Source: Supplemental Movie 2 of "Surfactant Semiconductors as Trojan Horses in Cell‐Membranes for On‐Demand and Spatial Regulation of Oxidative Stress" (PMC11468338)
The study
The authors made AcYF, a synthetic surfactant with a fullerenol head and acridine-yellow side chains, and test how it interacts with Caco-2 cells, a human line used as a model of intestinal epithelium, including in relation to oxidative stress.

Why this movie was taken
It is one of three live-cell movies: no surfactant (reference), low AcYF and high AcYF. Here AcYF is present at a low concentration, below the one at which it self-assembles; the exact value is not given. The supplement says "for 24h", without making clear whether this means loading or filming. Imaging is by 3D holo-tomographic microscopy (Nanolive), shown as a single greyscale panel. It is label-free: grey level reflects refractive index, not a fluorescent marker. The printed clock runs from 0 to 18 h over 109 frames, about 10 min apart if evenly spaced. Scale bar 20 µm.

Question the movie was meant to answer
What do the morphology and motility of Caco-2 cells look like over time when AcYF is present at low concentration?

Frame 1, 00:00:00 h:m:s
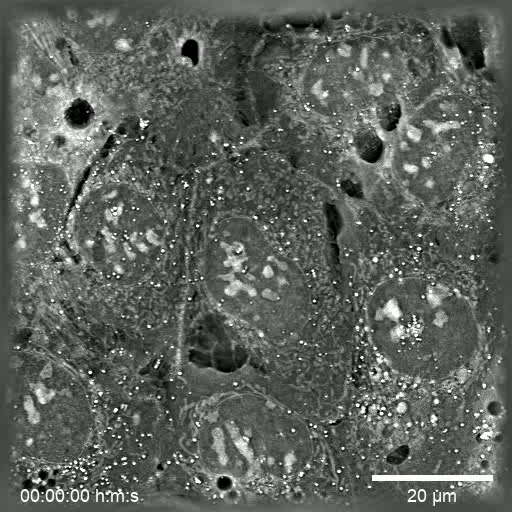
These Caco-2 cells form an almost closed epithelial sheet and look alive, attached and in interphase. Caco-2 cells are colon carcinoma cells that, in culture, join by junctions, polarise and come to resemble absorptive enterocytes. Contrast here is refractive index, so dense structures stand out: large nuclei, roughly 15–20 µm across, hold several irregular nucleoli, the sites of ribosome production, which suggests active biosynthesis. Fine threads and grains packing the cytoplasm are probably mitochondria, and the small, very refractile spheres are most likely lipid droplets, clustered most heavily beside and over the nucleus of one cell. Neighbours meet along narrow seams, some lined by fibres that may be actin bundles. The sheet is not fully sealed: slits and pockets of low index lie between cells and are probably fluid-filled gaps, while the rounder ones could be vacuoles or small lumens.

The experiment asks whether AcYF, too dilute to self-assemble, alters cell shape or movement. Single amphiphilic molecules could insert into membranes or enter cells, and the fullerenol head could affect redox balance, but AcYF itself cannot be identified here. No cell is rounded up, blebbing or visibly in mitosis. Because exposure may have begun before filming, this is a starting point, not necessarily an untreated state.

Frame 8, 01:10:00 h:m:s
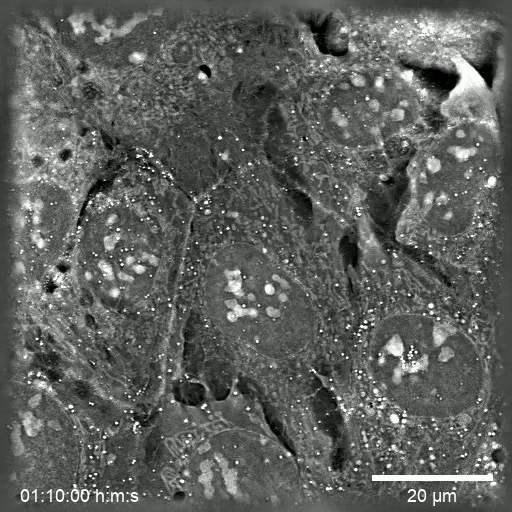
The sheet is remodelling its contacts while the cells stay alive and attached. Between the two nuclei nearest the upper-right corner, the two rounded pockets enlarge within 20 min and merge into one cleft by 40 min, so they were gaps between cells rather than vacuoles. The bordering cell's edge becomes dense and briefly pushes out a knob, probably a ruffle or bleb. Cytoplasm then partly refills the cleft while slits open farther along the border and around the lower end of the central cell. Actomyosin tension probably pulls weak contacts apart as protrusions close others.

The straight seam between the central cell and its left neighbour holds, suggesting firmer junctions there. At the upper-right corner, a dense process thickens beside a widening gap, perhaps a retracting margin. Nuclei shift mostly the same way by 3–7 µm; unequal distances suggest cell movement, though stage drift may contribute. Nucleoli persist and no cell divides or dies. Without the reference movie, none of this can be assigned to AcYF.

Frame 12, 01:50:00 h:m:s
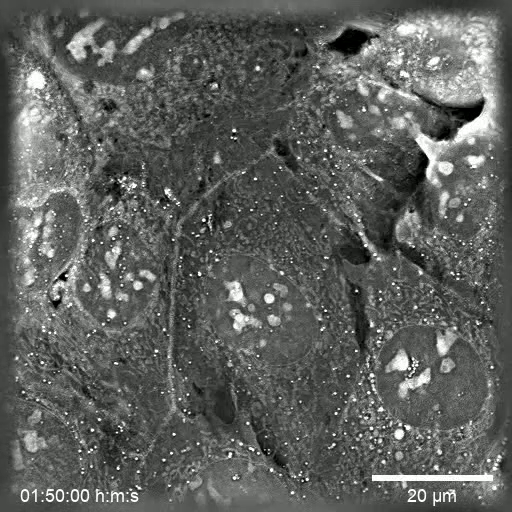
The cells are closing weak contacts around the central cell while still contesting the cleft at the upper right. That cleft widens until about 01:30 as the right-hand cell's margin draws into a smooth, dense rim, probably thickened by actomyosin tension. The margin then changes behaviour: a rounded knob, a ruffle or bleb, swells from its lower part by 01:40, and by 01:50 a pointed process reaches its left neighbour. Low-index cytoplasm, probably a thin lamella, meanwhile spreads from that neighbour into the cleft. The dense process I called a retracting margin is therefore better read as part of an actively remodelling edge.

Around the central cell, the upper slits close into a continuous seam, probably maturing junctions. The pocket at its lower left enlarges, crossed by fine strands, then largely fills by 01:50, while the slit on its right persists. Nuclei mostly shift together by about 2 µm, so drift could explain much of that movement. No division or death is visible.

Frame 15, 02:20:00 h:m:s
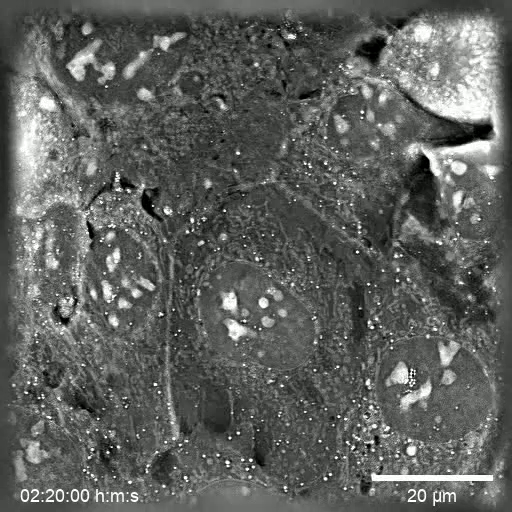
A cell at the upper-right corner is rounding up, probably for mitosis, while its neighbours trade contact along the cleft below it. Its margin becomes smooth and convex, and its most refractile area roughly doubles, from about 46 to 97 µm². Mitotic epithelial cells round by actomyosin contraction and hydrostatic pressure (PMC4696517), and rounding concentrates their dry mass (PMC6922317). Simple contraction would also fit, as no condensed chromosomes are visible.

Left of the cleft, a neighbour's thin lamella fills with granules and probable mitochondria, so organelle-bearing cytoplasm is following the leading edge. The cleft is not sealed, however: a pocket about 11 by 5 µm remains beneath the pointed process, about the same area as at 01:50. The rounded knob flattens into an irregular flap after 02:00, favouring a ruffle or small lamella over a simple bleb.

The central cell's upper tip lies about 5 µm lower, more than most nuclei move, so this border has truly shifted. Its upper-right seam closes into a line and the right-hand slit fades. The left seam holds, but gaps open above the left neighbour by 02:20, probably as its upper edge contracts. The lower-left pocket persists with a rounded outline, so my earlier reading that it had largely filled was premature.

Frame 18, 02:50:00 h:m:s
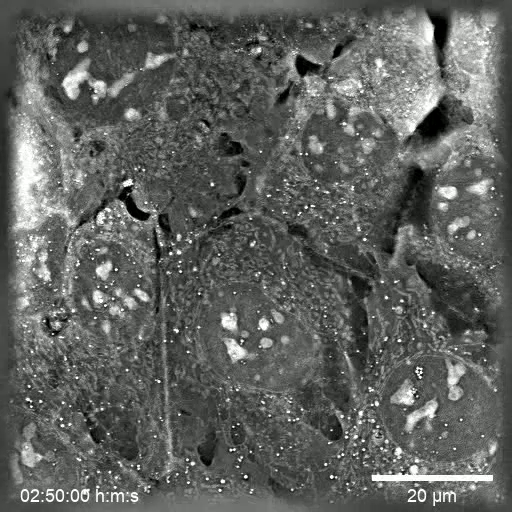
The rounded corner cell divides, while tension loosens several borders farther into the sheet. Its very dense area nearly doubles again by 02:30. At 02:40 two dense bodies of about 84 and 106 µm² face each other, touching at one narrow point between gaps, and the inner one has a knobbly, blebbing margin. This is what late cytokinesis looks like, and a dividing cell in the same study's high-AcYF movie passes through the same stages. Ten minutes later both bodies are much less refractile, the inner one is polygonal, and a slit above a wider pocket divides them: the daughters are spreading back into the sheet. Chromosomes are not resolved, so the division is inferred from the rounding, splitting and paired relaxation. The adjacent nucleus is displaced sideways by about 4 µm, unlike the others, probably pushed by the dividing cell and its daughter.

Below, the pointed process keeps contact and broadens into a flap, with a slit about 12–15 µm long beneath it. Around the central cell, the upper-right and right-hand borders reopen, a scalloped row of gaps appears above it, and even the left seam parts near its top. Closure was therefore reversible. The roughly 3 µm shift shared by most nuclei may be drift.

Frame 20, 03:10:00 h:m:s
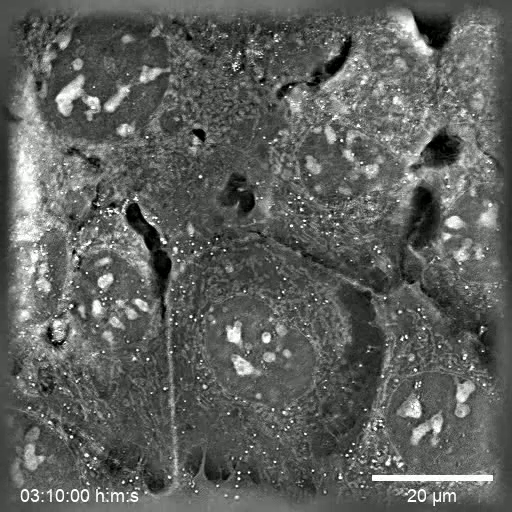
The two daughters of the corner cell keep flattening and join each other as tension concentrates on the central cell's left border. The inner daughter's dense, smooth rim relaxes into granular cytoplasm, and the slit dividing it from its sister at the edge of view closes to a faint line below a pocket. The pair is therefore probably building a new interface; the outlines of their new nuclei are still hard to see. The gaps on the inner daughter's other side link into a chain by 03:00, then narrow. Below, the bridge across the cleft broadens and loses density, leaving two rounded pockets.

The central cell's left seam peels from its top as separate gaps join into one channel about 18 µm long; the lower seam stays straight and taut, so adhesion there probably resists the pull. On its right, an organelle-poor crescent grows to about 6 µm wide. Being paler than the true gaps, it is probably a thin spreading lamella, so what I called reopening there was probably partly lamella. Above, scalloped gaps coalesce into one pocket.

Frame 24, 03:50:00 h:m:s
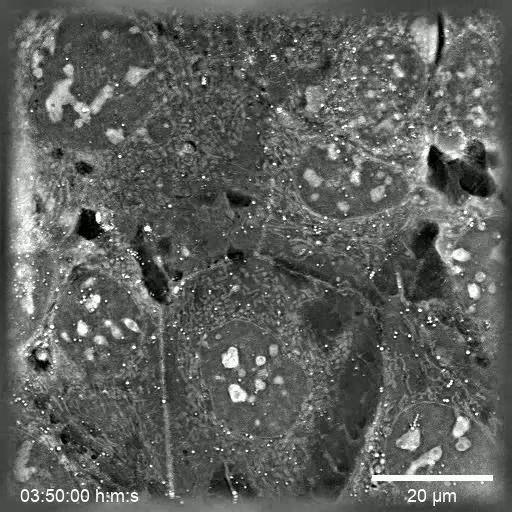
The two daughters rebuild their nuclei while tension reopens the right-hand cleft beneath them. The chain of gaps beside the inner daughter closes within 20 min, and the top-edge pocket narrows to a slit between the sisters. By 03:50 a nucleus with many small nucleoli has become distinct on each side of that slit, about an hour after the dense bodies parted. Nucleoli re-form as many small bodies after mitosis, so this pair strongly supports division. Below, a second pocket opens from 03:30 and joins the first by 03:50, leaving a gap about 11 µm across with dense, taut rims. The bridge beneath it thickens, while pale, fibre-crossed cytoplasm, probably lamella, enters the lower pocket.

The central cell's left channel shortens from about 18 to 12 µm as its lower end re-zips, so the peeling was reversible; a gap above the left neighbour enlarges. The organelle-poor crescent gains a second lobe, suggesting continued thin spreading. Nuclei travel between about 2 and 5.5 µm, least in the large upper-left cell and most beside the right-hand cleft, so drift alone cannot explain the movement.

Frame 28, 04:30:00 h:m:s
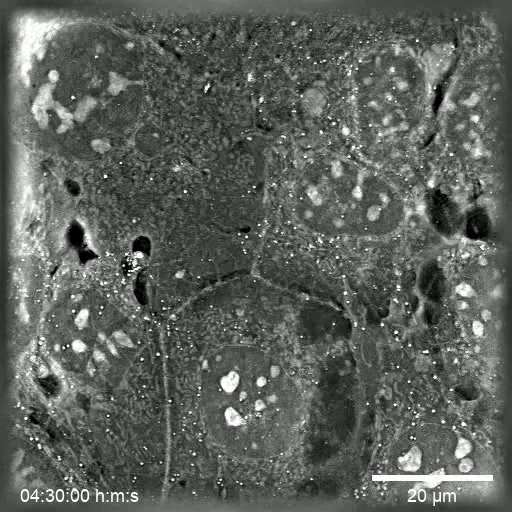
The cells are consolidating contacts around the central cell as the right-hand cleft closes from below. By 04:10, fibre-crossed cytoplasm, probably lamella, spans the lower pocket, and by 04:30 two small gaps remain. The upper pocket, still open, is divided by a bridge only after 04:20. A continuous seam emerges above the central cell and meets its upper border at a three-way junction, suggesting maturing adhesion.

Resealing is not uniform: the slit between the two new daughters extends from about 9 to 17 µm, so their young interface is still being pulled apart even as their nuclei sharpen. Both nuclei carry similarly small, numerous nucleoli. A droplet-rich cluster splits the left channel into two pockets.

The central cell's right border moves inward by about 4 µm, while its organelle-poor zone reaches the nucleus; my outward-spreading lamella reading was therefore too strong, and organelle exclusion or local thinning fits better. Most nuclei move 3–4 µm downward, but the upper-left one moves mainly sideways, so drift is not the whole explanation. No cell dies.

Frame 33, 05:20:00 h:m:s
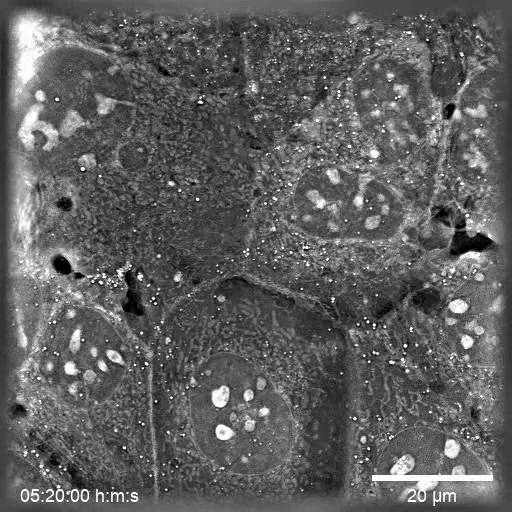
The two daughters re-zip their shared border and other cells reinforce contacts, although some gaps first widen. By 05:00 the 17 µm slit between the daughters has become a seam with one gap of about 2–3 µm left, and fibrous rims run along it, probably junctional actin. Their interface, pulled apart half an hour earlier, is therefore maturing into a normal cell border.

Farther down the right-hand cleft, a long gap opens at 04:40–04:50 and largely refills by 05:00. The upper pockets fuse into one angular space, later crossed by strands, so adhesion there is still weak. On the central cell's left, the channel pockets rejoin, peak near 05:00, then shrink to about 7 µm. The left neighbour's edge forms a dense band continuous with the taut lower seam, which probably carries tension.

The central cell's upper border thickens into a fibrous band and its right edge straightens. Its organelle-poor zone pales and narrows, favouring reversible local thinning. Nuclei shift unequally, by 1–4 µm, and no further cell divides or dies.

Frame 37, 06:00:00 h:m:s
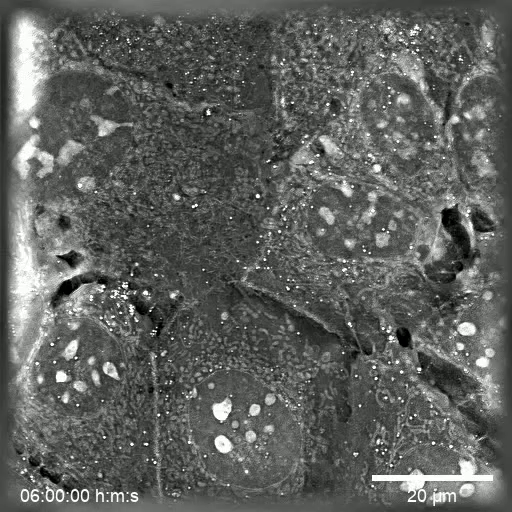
Tension now opens two long borders in the sheet while the cells keep reworking the right-hand cleft. Above the left neighbour, a curved gap appears by 05:50 and widens by 06:00, nearly reaching the pocket beside the central cell. The droplet-rich cluster stays below this gap, so it probably belongs to the left neighbour and is moving with its contracting edge; it is less likely to bridge the channel, as I implied. On the lower right, a diagonal gap of about 20 µm opens after 05:40, with fibrous margins that suggest weak adhesion under actomyosin pull.

In the right-hand cleft, a rounded protrusion enlarges from the cell on its left, and the remaining space curves around it by 06:00.

Mitochondria-like rods enter the central cell's organelle-poor zone, favouring reversible thinning. Beside the upper-left nucleus, a round body about 5 µm wide disappears by 05:40; it could be a vacuole, or a micronucleus or nuclear lobe leaving the imaged plane. No cell divides or dies.

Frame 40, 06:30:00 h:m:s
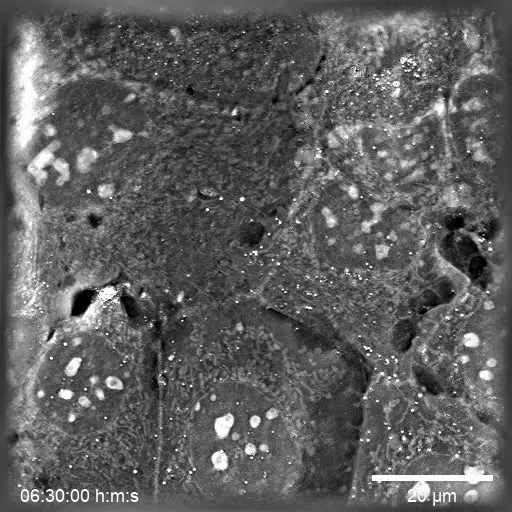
The left neighbour has re-attached to the cell above it, but only over a narrow site. The middle of the curved gap closes by 06:10. By 06:20 the left neighbour's edge is drawn into a dense peak tipped by the droplet-rich cluster, with a pocket on each side. This shape fits a strong local adhesion under actomyosin tension, and it supports the cluster belonging to this cell.

The right-hand cleft widens at 06:10, then breaks into a chain of pockets as cytoplasm bridges it. The lower-right diagonal gap shrinks to an oval about 6 µm long, so that opening was also reversible. A new slit opens between the top cell and a granular, droplet-rich cell that is moving into view at the upper right; no nucleus can be made out in this cell, so early mitosis is possible.

The central cell's organelle-poor zone broadens to about 9 µm and pales along a scalloped right border, so its refilling was only temporary. Below the granular cell, the inner daughter's nucleus loses its clear outline while nucleolus-like bodies remain, so overlap by its neighbour or a change in height is likelier than mitosis there.

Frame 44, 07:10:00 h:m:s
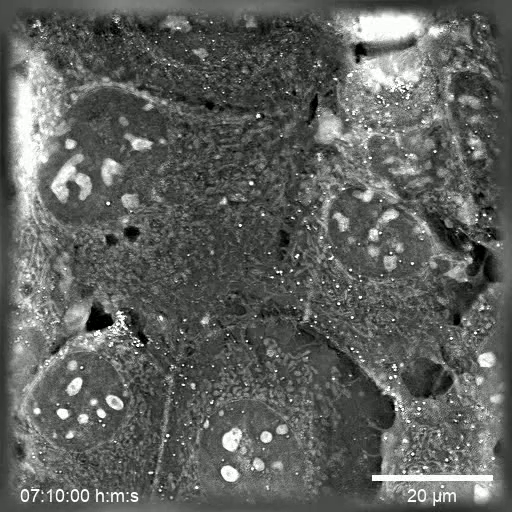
A second cell, in the upper-right group, is now probably dividing. The granular, droplet-rich cell there shows no nucleus up to 07:00. At 07:10 it is replaced by two very dense zones of about 44 and 39 µm² that face each other across a taut slit about 10 µm long, with the upper one cut off by the edge of view. Paired dense bodies appearing within 10 min match the earlier corner-cell division at its splitting stage. Chromosomes are not resolved, so sudden contraction of two neighbours remains a weaker alternative. A rounded knob, probably a bleb, swells on the nearby border from 07:00, where a slit also opens.

Elsewhere the left neighbour's contact slackens: the pocket right of its droplet-rich peak widens until about 06:50, then shrinks, and the droplets spread out along the margin. The right-hand cleft becomes angular, while the lower-right pocket widens to about 9 µm.

The central cell's organelle-poor zone bulges further than its nucleus moves, against a scalloped, strand-bearing edge, so outward spreading or the neighbour's retraction deserves reconsideration. Below the upper-left nucleus, two round low-index bodies become distinct and travel with it, probably vacuoles.

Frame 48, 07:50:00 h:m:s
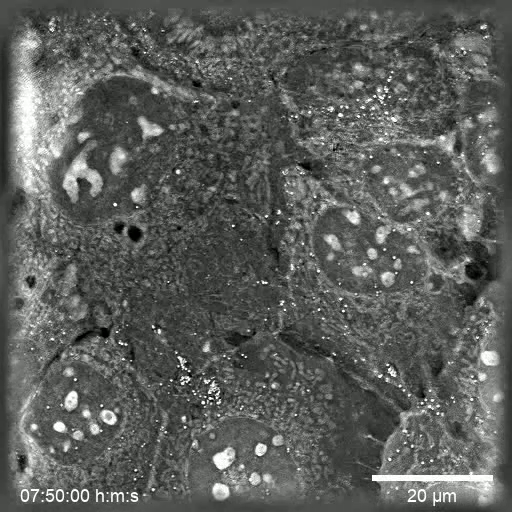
The two probable daughters in the upper-right group relax and flatten together, as cells do on leaving mitosis. The lower one is a droplet-rich dome at 07:20, spreads from 07:30, and by 07:50 reveals a nucleus with several nucleoli. The upper dense body fades over the same half hour, the slit closes into a seam by 07:30–07:40, and by 07:50 nucleoli are faintly visible beyond that seam at the edge of view. The nuclear outline of the cell below returns, so it had only been overlapped, and the knob flattens into the margin.

The droplet-rich cluster travels about 15 µm across the left seam towards the central cell and splits in two. My assignment of it to the left neighbour was therefore probably wrong; a protrusion of the cell above may carry it, or it may lie on the surface. The left neighbour's dense rim relaxes and its pocket narrows to a slit.

Cytoplasm closes most of the lower-right pocket by 07:30, while the right-hand cleft partly refills. Fine strands still tether the lower-right neighbour across the central cell's thin zone. No cell dies.

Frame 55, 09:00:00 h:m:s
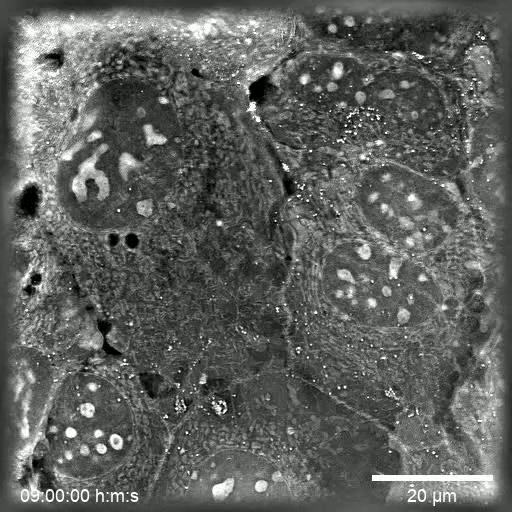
The right-hand cells slide past the large upper-left cell, and the border between them begins to open. The right-hand and central nuclei descend about 5–6 µm, whereas the upper-left nucleus and the paired vacuole-like bodies beneath it shift only about 1–2 µm, so stage drift cannot explain the difference. Slits appear along this border by 08:50. At 09:00 a gap about 4 µm wide opens at its upper end, beside the increasingly dense top cell. That cell is contracting or rounding up; no nucleus can be seen in its visible part, so mitotic entry is possible.

Spreading closes other gaps: granular cytoplasm fills much of the right-hand cleft, and the pocket above the central cell becomes a rounded hollow before disappearing. The curved gap above the left neighbour closes, but a pocket opens nearby, so contacts remain reversible.

In the upper-right cell, the lower daughter of the 07:10 division, flattening reveals two adjoining nuclear profiles with discrete nucleoli; a deeply lobed nucleus, a binucleate cell or stacked neighbours would fit. Across the seam, its probable sister shows several nucleoli at the edge of view. No cell visibly dies.

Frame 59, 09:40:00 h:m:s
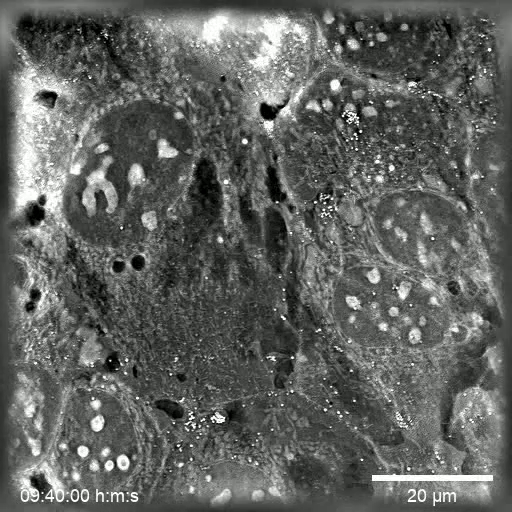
The top cell is probably in mitosis, while the large upper-left cell below it is stretched or thinned toward its right-hand neighbours. At 09:20–09:30 the top cell holds one elongated, very refractile band; by 09:40 two dense patches lie about 9 µm apart inside it. Separating chromosome sets would look like this, though the edge of view cuts the cell and uneven thickness could mimic them. A persistent gap marks its lower tip.

In the upper-left cell, parallel low-index streaks appear by 09:20, fade at 09:30 and return stronger at 09:40, the largest about 5 by 10 µm beside the nucleus. Granular strands between them suggest organelles redistributing along tension lines, though fluid-filled clefts under or between overlapping cells are possible. The border opening I reported was not steady: its upper slit largely closes by 09:20, then reopens.

The upper-left nucleus keeps its horseshoe nucleolus as its outline sharpens, indicating interphase, and its paired vacuole-like bodies stay intact. It descends 2–3 µm, the right-hand nuclei 4–5 µm, so shared movement or drift now outweighs sliding. In the upper-right cell, droplets gather into a tighter cluster and the second nuclear profile blurs, leaving a lobed or double nucleus unresolved. No cell dies.

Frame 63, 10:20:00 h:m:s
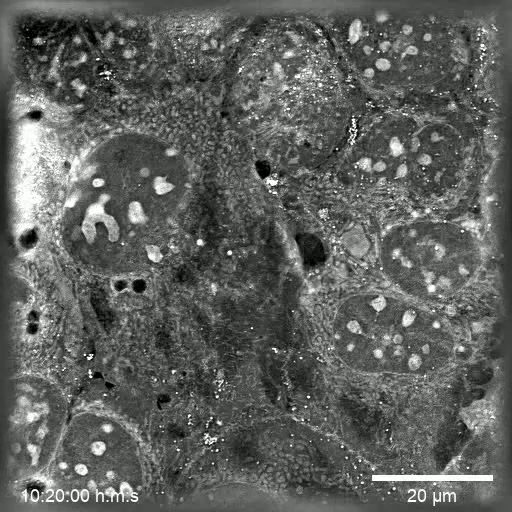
The top cell completes a probable division, the third in this field, and its daughters spread back into the sheet. At 09:50 a smooth, dense, rounded body about 12–13 µm wide stands apart, with small gaps between it and a second dense mass at the edge of view. Both lose refractility by 10:00–10:10, and by 10:20 the nearer one is a granular dome over 20 µm wide. The sequence of rounding, two dense patches, two bodies and paired flattening fits cytokinesis; contraction and recovery of neighbours is less likely, though no furrow was caught at this frame spacing.

The upper-right cell's nuclei seem to move about 10 µm down and sideways, twice the roughly 4–5 µm shared descent, probably pushed by the spreading dome. Its two adjoining profiles reappear, supporting a lobed or double nucleus, and the droplets line up along the dome's border.

In the upper-left cell, mitochondria-like threads refill the low-index streaks, mostly by 10:20, so that thinning was reversible. Its right-hand border keeps one rounded pocket about 5 µm wide, while the gap under the top cell shrinks.

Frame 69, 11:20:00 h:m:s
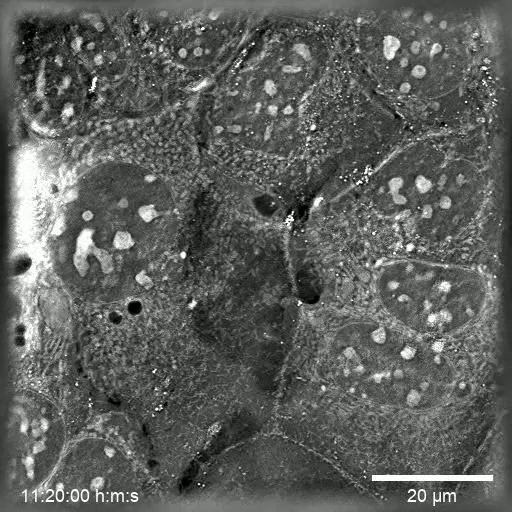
The daughters of the top cell finish spreading and rebuild their nuclei, and the cells around them consolidate their borders. In the dome cell a nucleus with many discrete nucleoli emerges by 10:40 and is clear by 10:50–11:00, curving around granular cytoplasm on one side. Across its upper-left border, where the second dense mass lay at 09:50, another nucleus with small round nucleoli appears over the same period. It is probably the sister, so division now explains this pair better than simple recovery from contraction. By 11:20 a fibrous, droplet-lined band runs between the dome and upper-right cells, probably junctional actin under tension. It meets a newly continuous seam down the upper-left cell's right border at the remaining gaps, which enlarge until about 11:10 and then narrow.

Thinning returns in the upper-left cell: low-index areas merge into a long lens by 10:40, then pale unevenly, so the earlier refilling was temporary. Its border nevertheless holds, suggesting organelle exclusion or local thinning rather than detachment. Lower down, a diagonal cleft opens from 11:00.

Nuclei share a roughly 5–7 µm descent, so drift may contribute. No cell visibly dies.

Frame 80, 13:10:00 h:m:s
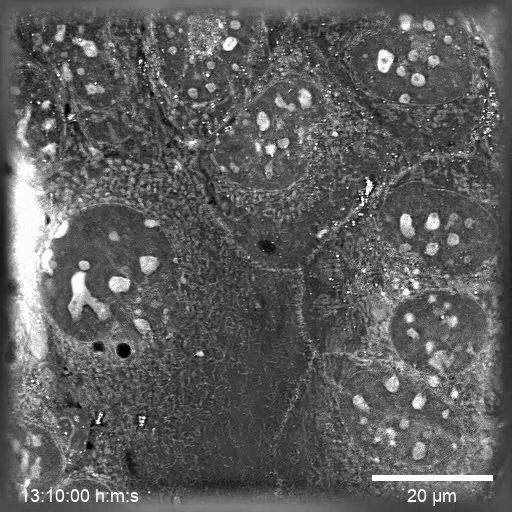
The cells convert most of their contested borders into continuous seams, leaving this part of the sheet better sealed than at any earlier point. The pocket on the upper-left cell's right border enlarges until 11:40 and disappears by 12:20; the dome cell advances into the space above it, and the three borders meet at a Y-shaped junction. One shrinking hollow remains just inside the dome's edge, perhaps a vacuole or a trapped gap. A fine seam also emerges between the lower two right-hand nuclei, separating their cells.

The upper-left cell refills its thinned area with mitochondria-like threads by 12:20, and it stays filled, so the thinning was again reversible. Its paired vacuole-like bodies persist.

Lower nuclei descend about 7–8 µm but the top-right one only 1–2 µm, so the sheet is probably spreading or stretching rather than merely drifting. One outline now seems to enclose the upper-right cell's nucleoli, weakening my binucleation reading. No cell visibly divides or dies.

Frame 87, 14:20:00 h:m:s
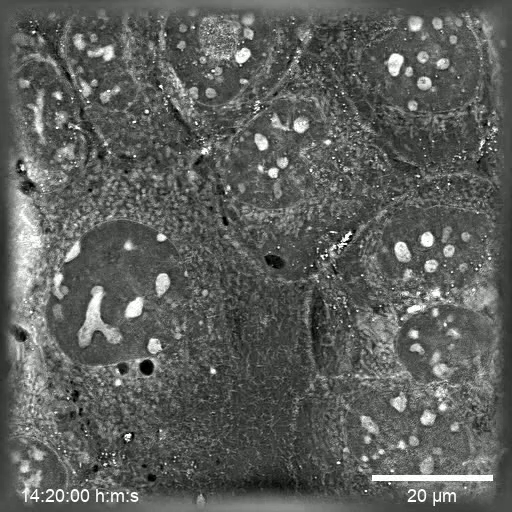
Tension is easing at the sheet's left edge, while a new weak point opens on the upper-left cell's right border. The dense mass beside that cell stays highly refractile until 13:40, then fades and narrows, and small gaps surround it by 14:20. A contracted cell is probably flattening there, though movement out of the imaged plane also fits. Just above it, a separate cell's nucleus with a long nucleolus gains a sharper outline.

On the right, the seam between the lower two cells straightens as if pulled taut. Beside the vertical border a slit about 9 µm long opens by 14:20, so the sealing I described is still reversible. The dome's border band loses density after 13:40, and its droplets scatter, then line up farther down it.

In the upper-left nucleus, a small round nucleolus joins the forked one, consistent with the coalescence of these liquid-like bodies in interphase. The hollow inside the dome persists rather than shrinking, favouring a vacuole. No cell visibly divides or dies.

